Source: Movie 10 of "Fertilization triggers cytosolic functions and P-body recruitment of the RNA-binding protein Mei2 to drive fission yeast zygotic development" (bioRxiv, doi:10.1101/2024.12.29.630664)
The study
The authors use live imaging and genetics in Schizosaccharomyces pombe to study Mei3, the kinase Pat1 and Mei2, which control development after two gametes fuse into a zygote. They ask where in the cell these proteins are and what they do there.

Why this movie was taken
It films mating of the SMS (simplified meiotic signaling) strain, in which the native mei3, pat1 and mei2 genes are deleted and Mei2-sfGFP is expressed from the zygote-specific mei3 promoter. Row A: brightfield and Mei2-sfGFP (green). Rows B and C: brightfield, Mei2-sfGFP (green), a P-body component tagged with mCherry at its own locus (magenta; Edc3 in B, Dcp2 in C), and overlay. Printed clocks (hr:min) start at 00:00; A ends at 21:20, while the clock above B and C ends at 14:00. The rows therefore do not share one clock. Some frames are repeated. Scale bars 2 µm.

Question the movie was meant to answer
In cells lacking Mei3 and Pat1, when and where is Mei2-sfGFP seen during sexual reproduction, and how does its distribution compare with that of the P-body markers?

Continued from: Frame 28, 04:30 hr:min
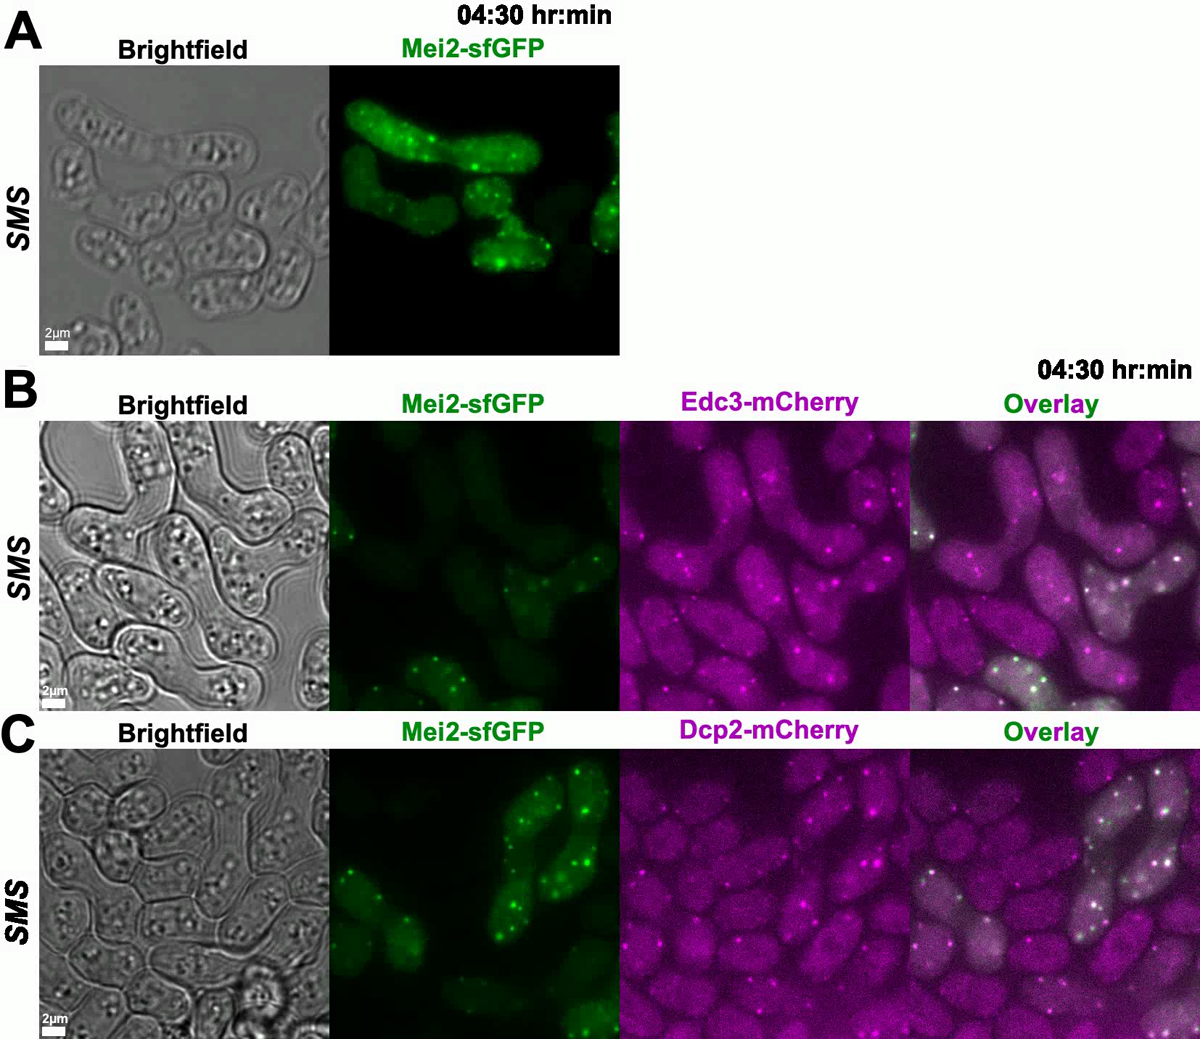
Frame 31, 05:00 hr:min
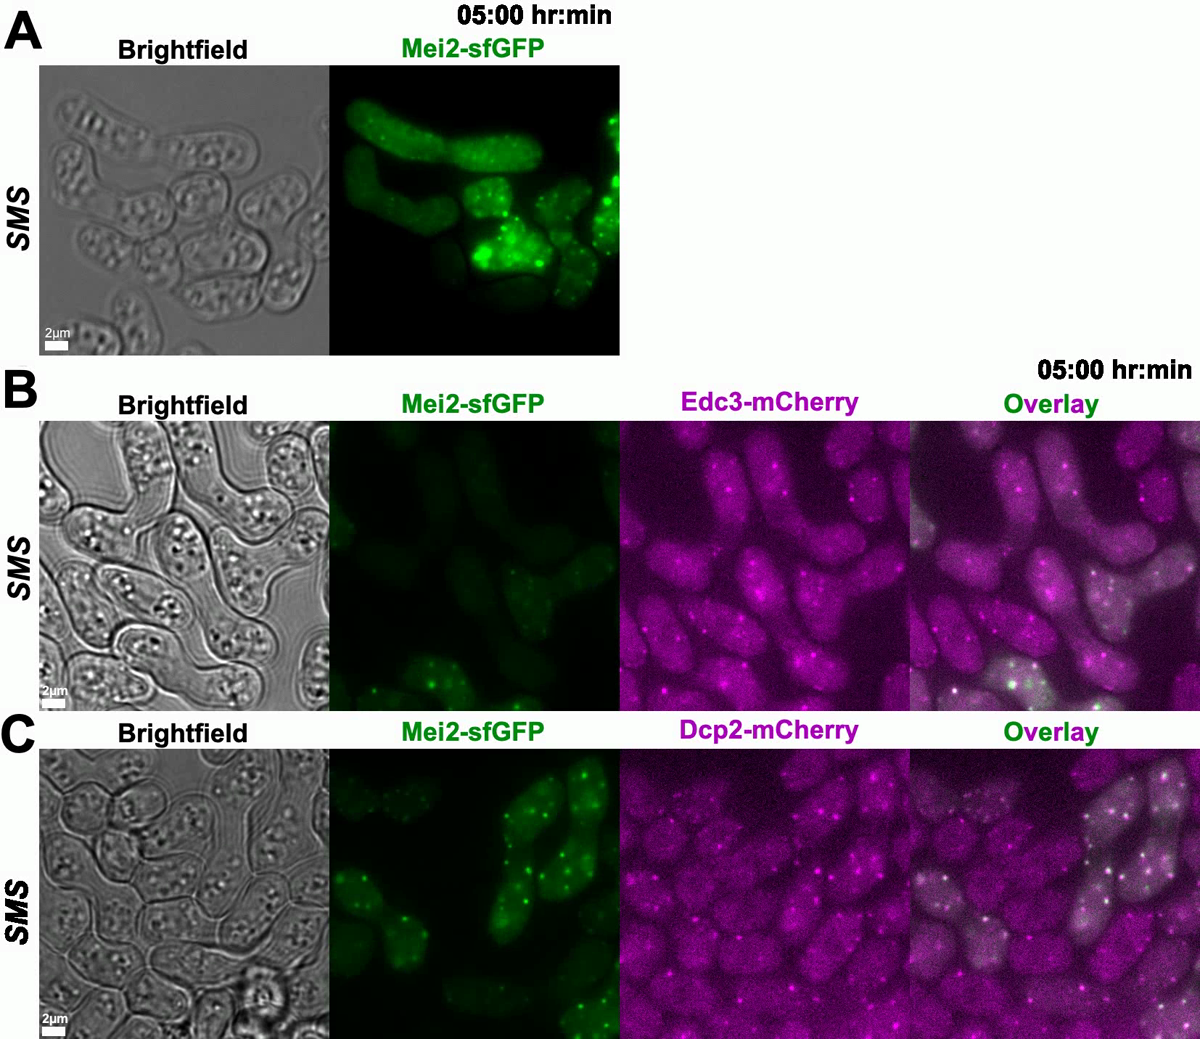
A fourth well-resolved zygote in the first field is repeating the diffuse-then-punctate sequence, this time over about 40 minutes. Faint from 04:20, both of its halves glow evenly at 04:40 to 04:50 and carry scattered Mei2 foci by 05:00. Very faint cells beneath the third zygote may be starting too, or catching its glare.

The third zygote's Mei2 keeps rising, and its foci become larger and brighter in one half by 05:00. Continued recruitment or coalescence of condensates could explain this, though focus may contribute. The second zygote's foci meanwhile fade into a more even cytoplasm, as the leading pair's did earlier. This suggests strong punctate enrichment is often an early phase, perhaps because binding sites saturate or P-bodies shrink.

The Edc3 field agrees: the zygote that fused at about 01:40 now loses contrast in its Mei2 foci, while the lower-edge zygote keeps bright ones. In the Dcp2 field, foci still match Dcp2, and another pair gains faint Mei2 with small puncta, up from barely above background at 04:30. I see no clear spores.

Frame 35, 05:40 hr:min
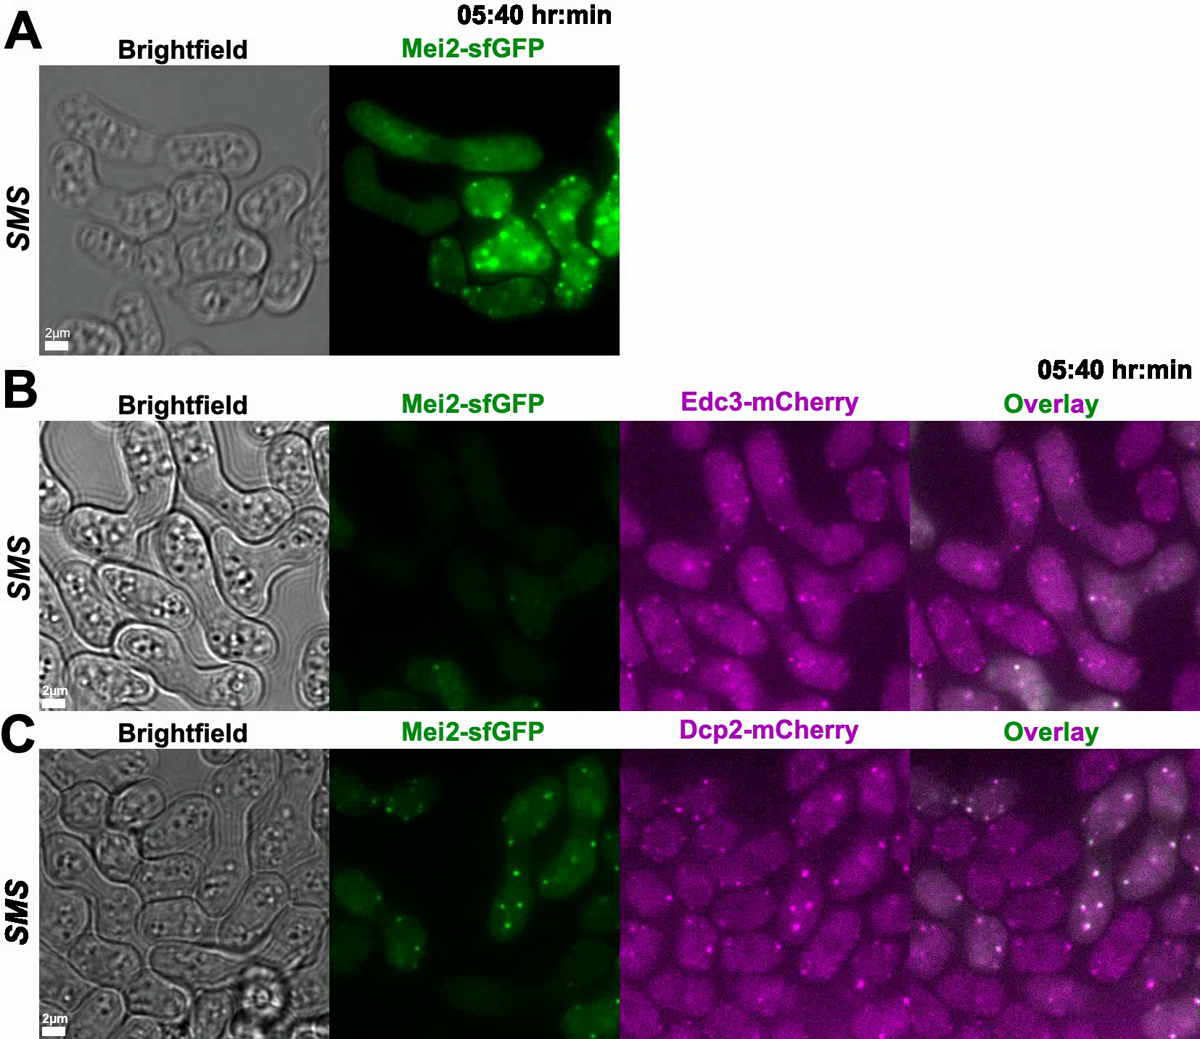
Another zygote in the first field has switched on the mei3 promoter, so the very faint cells beneath the third zygote were starting, not catching its glare. Two adjoining cells brighten together, evenly at first, show scattered Mei2 foci by 05:20–05:30 and carry many by 05:40. Their synchrony suggests they are two halves of one zygote. The fourth zygote meanwhile accumulates much more Mei2, with larger, brighter foci in both halves.

The third zygote's large blobs at 05:00 resolve into many small foci by 05:10 and look merged again at 05:40, so focus or overlap explains them better than the steady coalescence I considered. The leading and second zygotes stay dimmer and mostly even, supporting an early punctate phase.

In the Dcp2 field, the recently lit group gains brighter Mei2 foci, several matching Dcp2. In the Edc3 field, the lower-edge zygote's foci weaken, possibly through release, lower expression or focus. I see no clear spores.

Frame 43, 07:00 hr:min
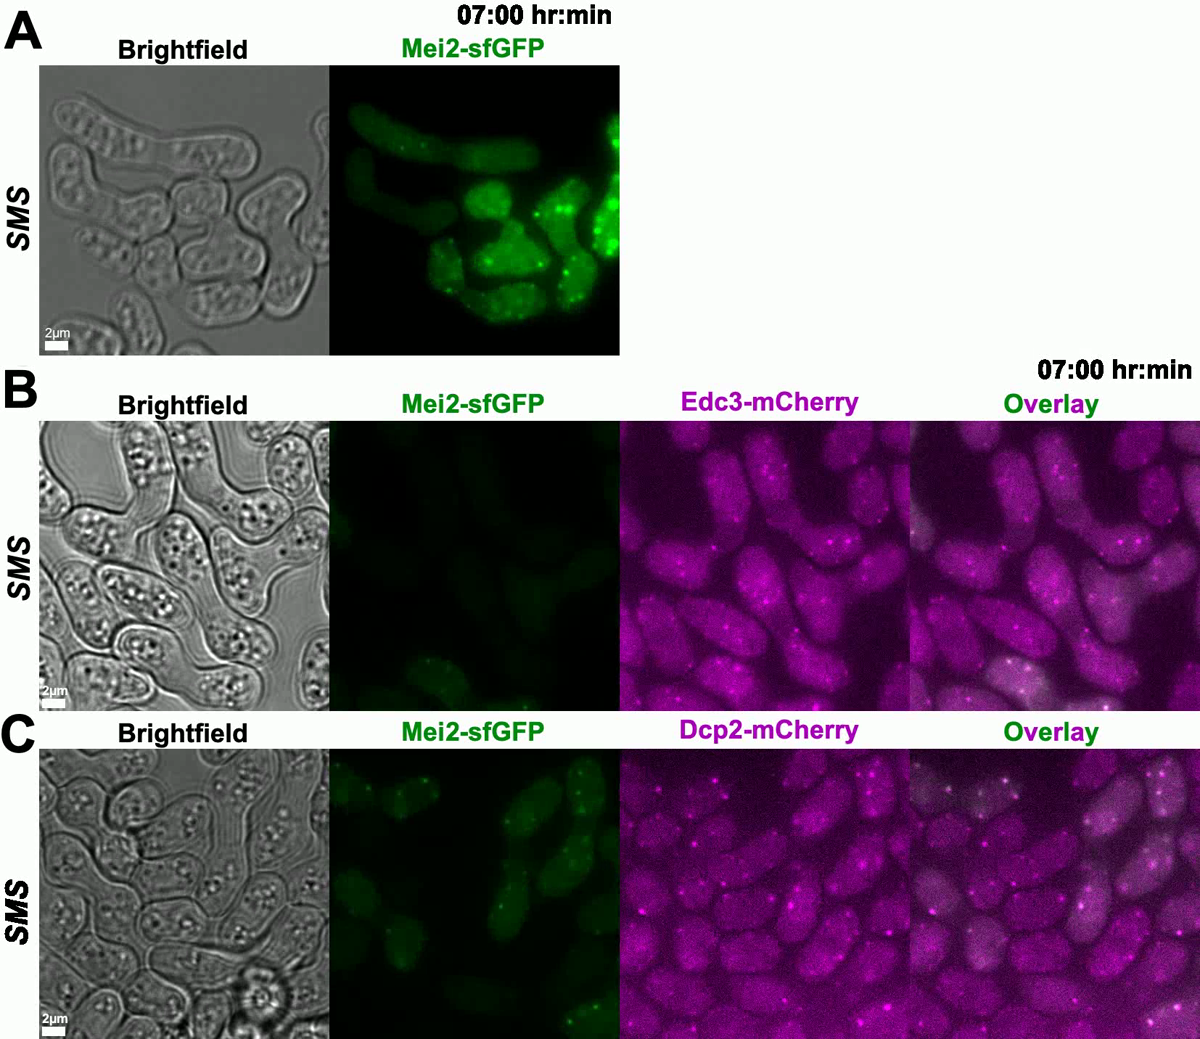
Most zygotes are now past peak Mei2 accumulation, and the protein is leaving its strong foci, though the later ones lag. In the first field, the third zygote peaks near 06:00; its many bright foci then shrink in number and contrast, leaving mostly even, dimmer cytoplasm by 07:00. The leading and second zygotes fade further. The youngest zygote instead brightens and reaches its richest set of foci around 06:20 to 06:30, and the fourth and edge zygotes are still close to their highest levels at 07:00 with bright foci, so bleaching alone cannot explain the staggered declines. A limited burst of mei3-promoter activity followed by turnover is probable. Because these cells lack Pat1, such turnover would have to use a route other than Pat1-promoted degradation.

In the Edc3 field, Mei2 is now very weak in most zygotes while Edc3 puncta remain, so Mei2 fades there without wholesale loss of P-bodies. Dcp2-field zygotes also dim; their remaining Mei2 foci still often match Dcp2, whose puncta vary with focus. I see no new zygote switching on and no clear spores.

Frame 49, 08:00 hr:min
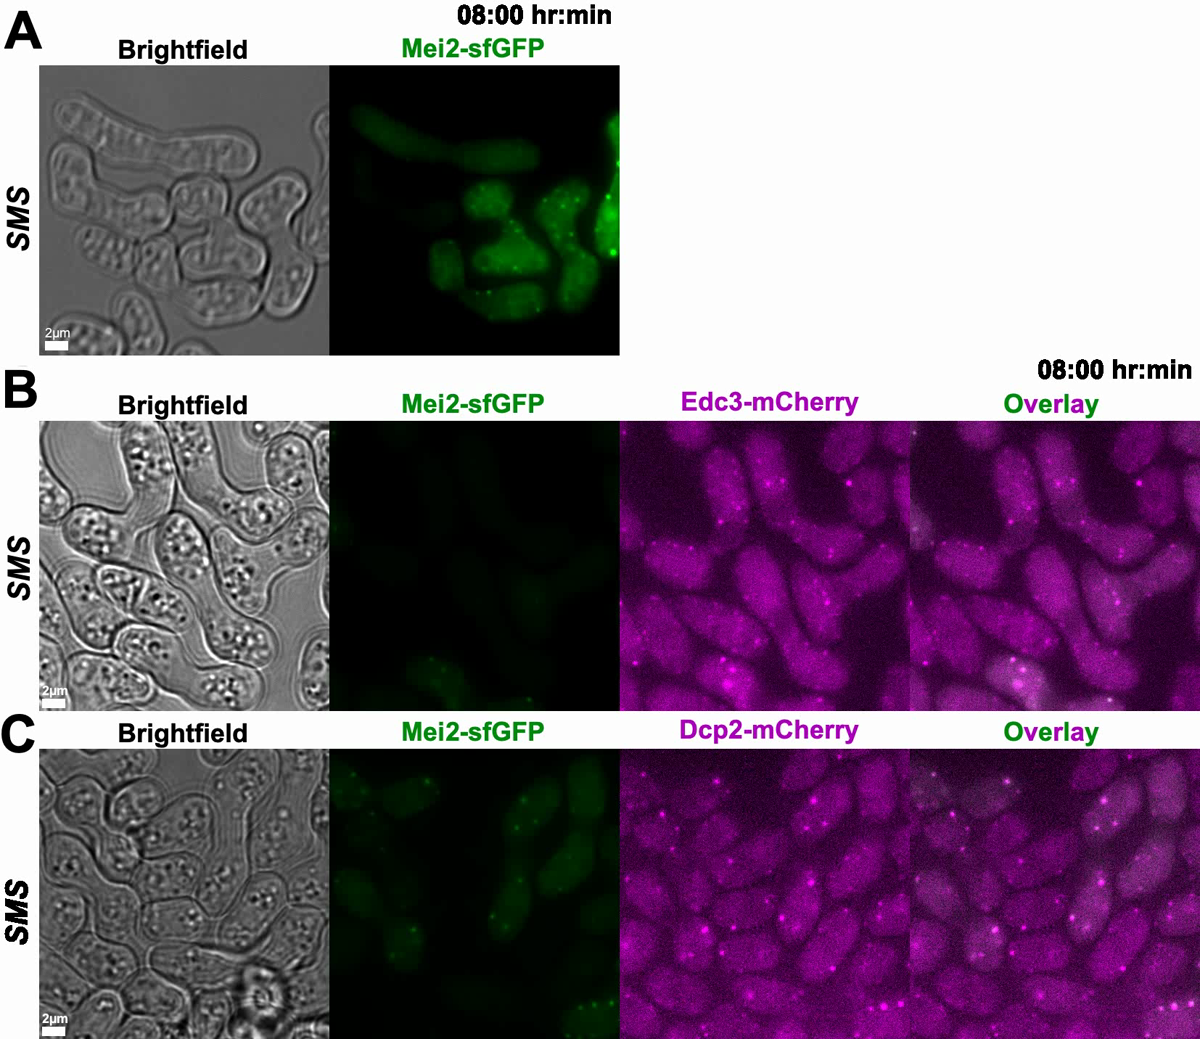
Mei2 is now declining across the whole first field. The leading zygote, first to switch on the mei3 promoter, drops to almost background by 08:00. The second dims further, and the younger zygotes, including the one still gaining foci around 06:20, lose both cytoplasmic signal and bright puncta. Loss largely follows the order of activation, and each zygote halves its Mei2 in roughly one and a half to two hours once its decline starts, as expected if each has a limited burst of synthesis followed by turnover. Cell outlines barely change, so growth is not diluting the protein, though bleaching may add to this more synchronous fall.

Small Mei2 foci still stand out in the dimming cytoplasm of the younger zygotes, so P-body-like enrichment is reduced but not abolished. In the Edc3 field, Edc3 puncta persist where Mei2 is nearly gone, and the lower-edge zygote keeps Mei2 foci that match Edc3. Several Dcp2-field foci also still coincide. P-bodies therefore outlast Mei2 accumulation. One Edc3-field cell that never made Mei2 builds a septum across its middle from about 07:20, dividing as an unmated cell rather than a zygote. I see no new activation and no clear spores.

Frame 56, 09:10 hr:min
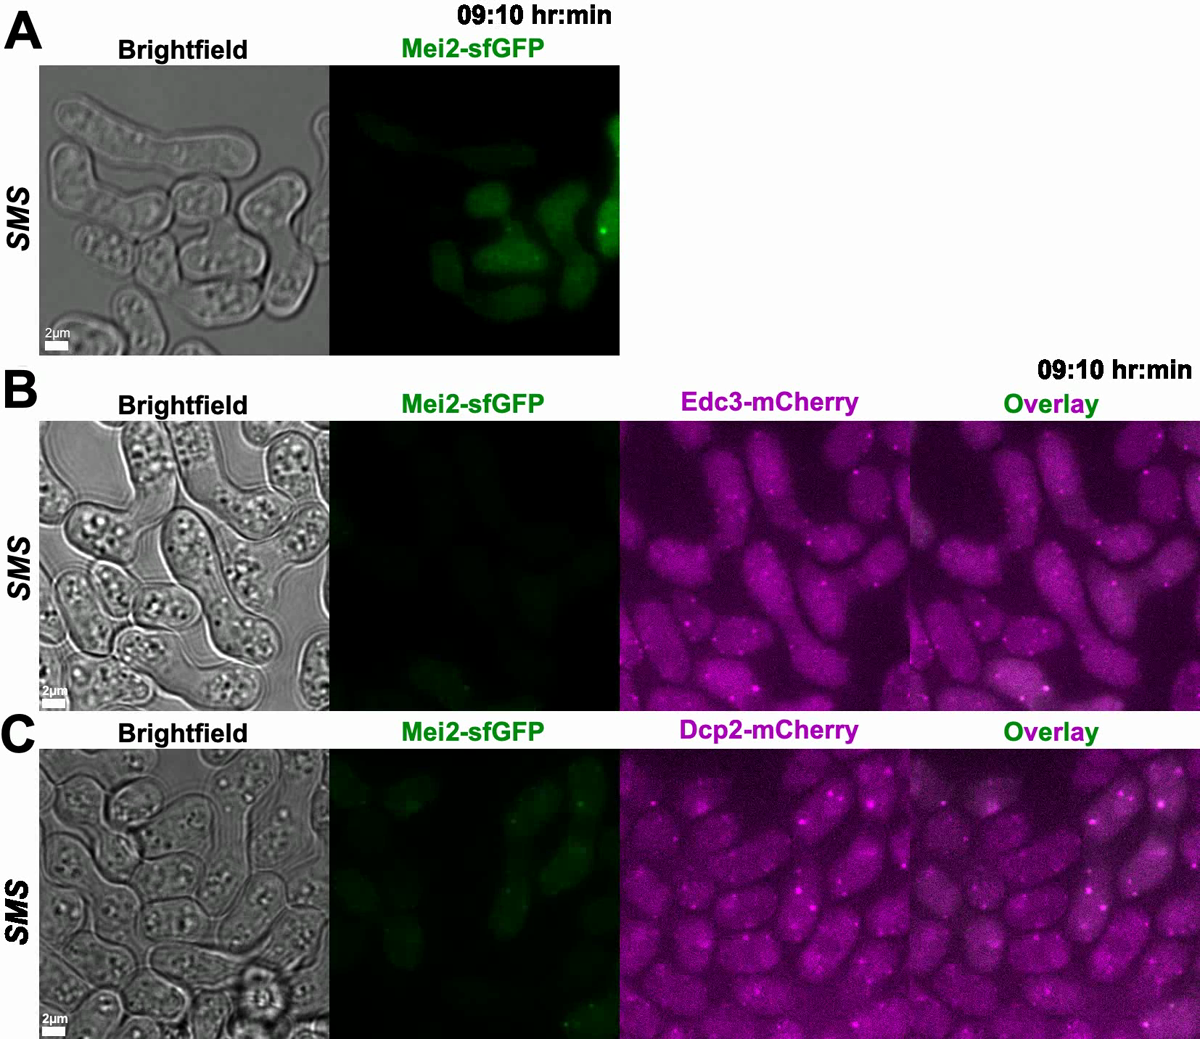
Mei2 is still being lost, and what remains in the first field is now mostly spread evenly through the cytoplasm. The small foci in the younger zygotes thin out soon after 08:00 and do not return convincingly. By 09:10 these cells are dim and nearly uniform, apart from a prominent focus in the edge zygote. The second zygote falls close to background, joining the leading one, which fits the staggered burst-then-turnover pattern. Foci lose contrast while diffuse Mei2 is still present, so falling total Mei2 alone may not explain their loss. Fewer RNA-binding sites or P-body remodelling are possible, but focal drift could hide small foci.

In the Edc3 field, only the lower-edge zygote keeps obvious Mei2, now mostly diffuse; its Edc3 puncta persist but vary. The cell that was building a septum there has split by about 08:10 into two oval daughters, both with Edc3 and neither with Mei2, as expected if the mei3 promoter needs fusion. The Dcp2-field zygotes retain bright Dcp2 puncta as their Mei2 foci weaken, so a P-body alone does not guarantee strong Mei2 enrichment. I see no new activation and no clear spores.

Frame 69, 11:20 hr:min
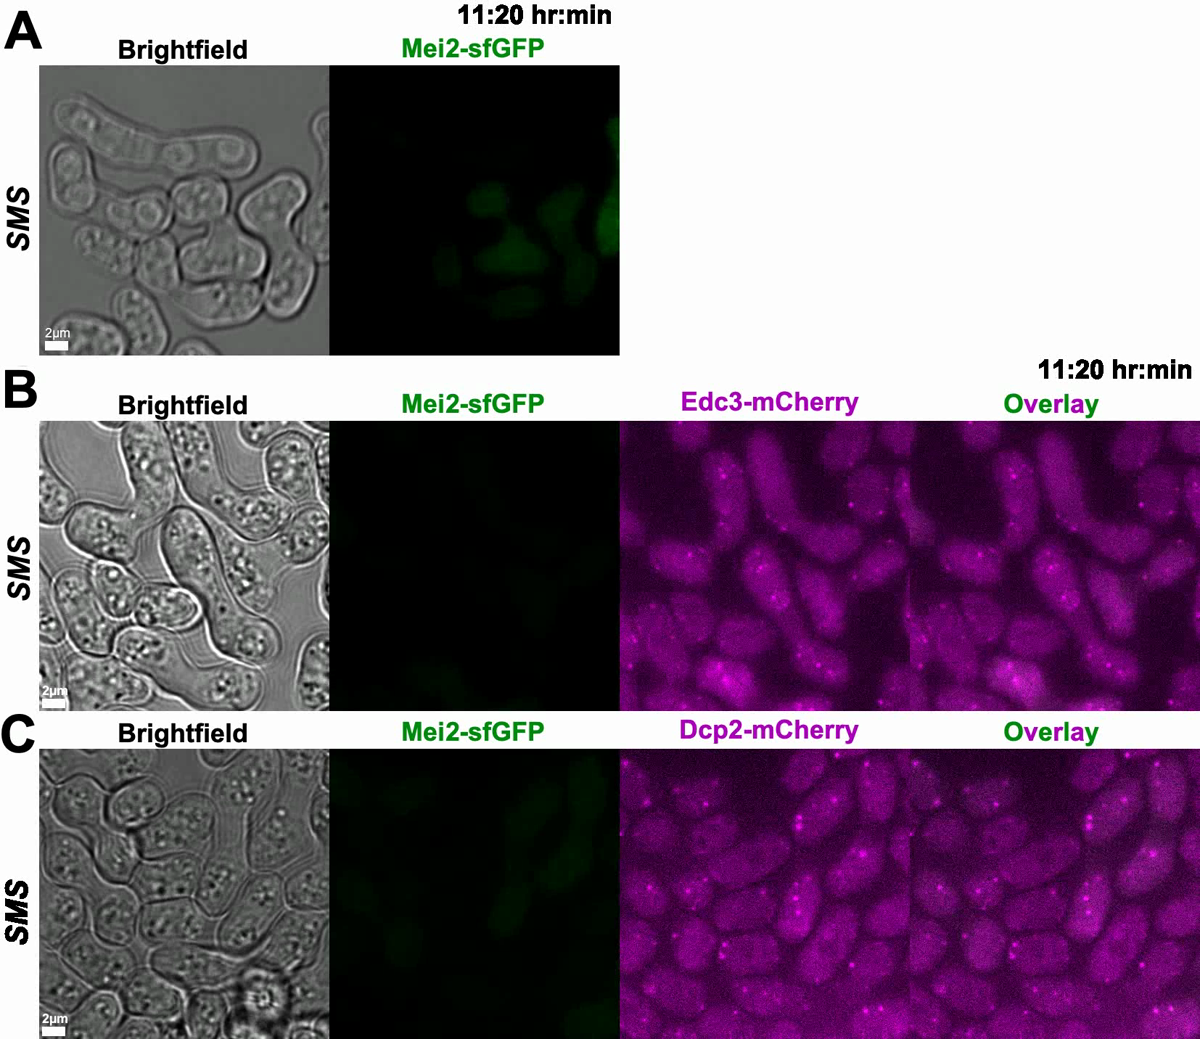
The two earliest zygotes in the first field now appear to be packaging their contents into spores, so meiosis has probably gone forward with Mei2 alone, without Pat1 or Mei3. Rounded, smooth-edged bodies become visible inside both from about 10:20; by 11:20 the leading, bent zygote shows about two in each half, while fewer are clear in the second and the later zygotes still look undivided. This follows the order of mei3-promoter activation, and it happens after Mei2 has fallen to background. Mei2 may therefore be needed to commit the zygote rather than to build spores.

The younger zygotes keep losing Mei2, which stays almost uniform; the edge zygote remains brightest, but its strong focus at 09:10 fades and returns only weakly at times.

P-bodies persist: Edc3 and Dcp2 puncta remain as Mei2 nears background. The separate ovals in the Edc3 field are the two daughters of the unmated cell that divided earlier, still without Mei2, and not spore compartments. I see no definite spores in either marker field.

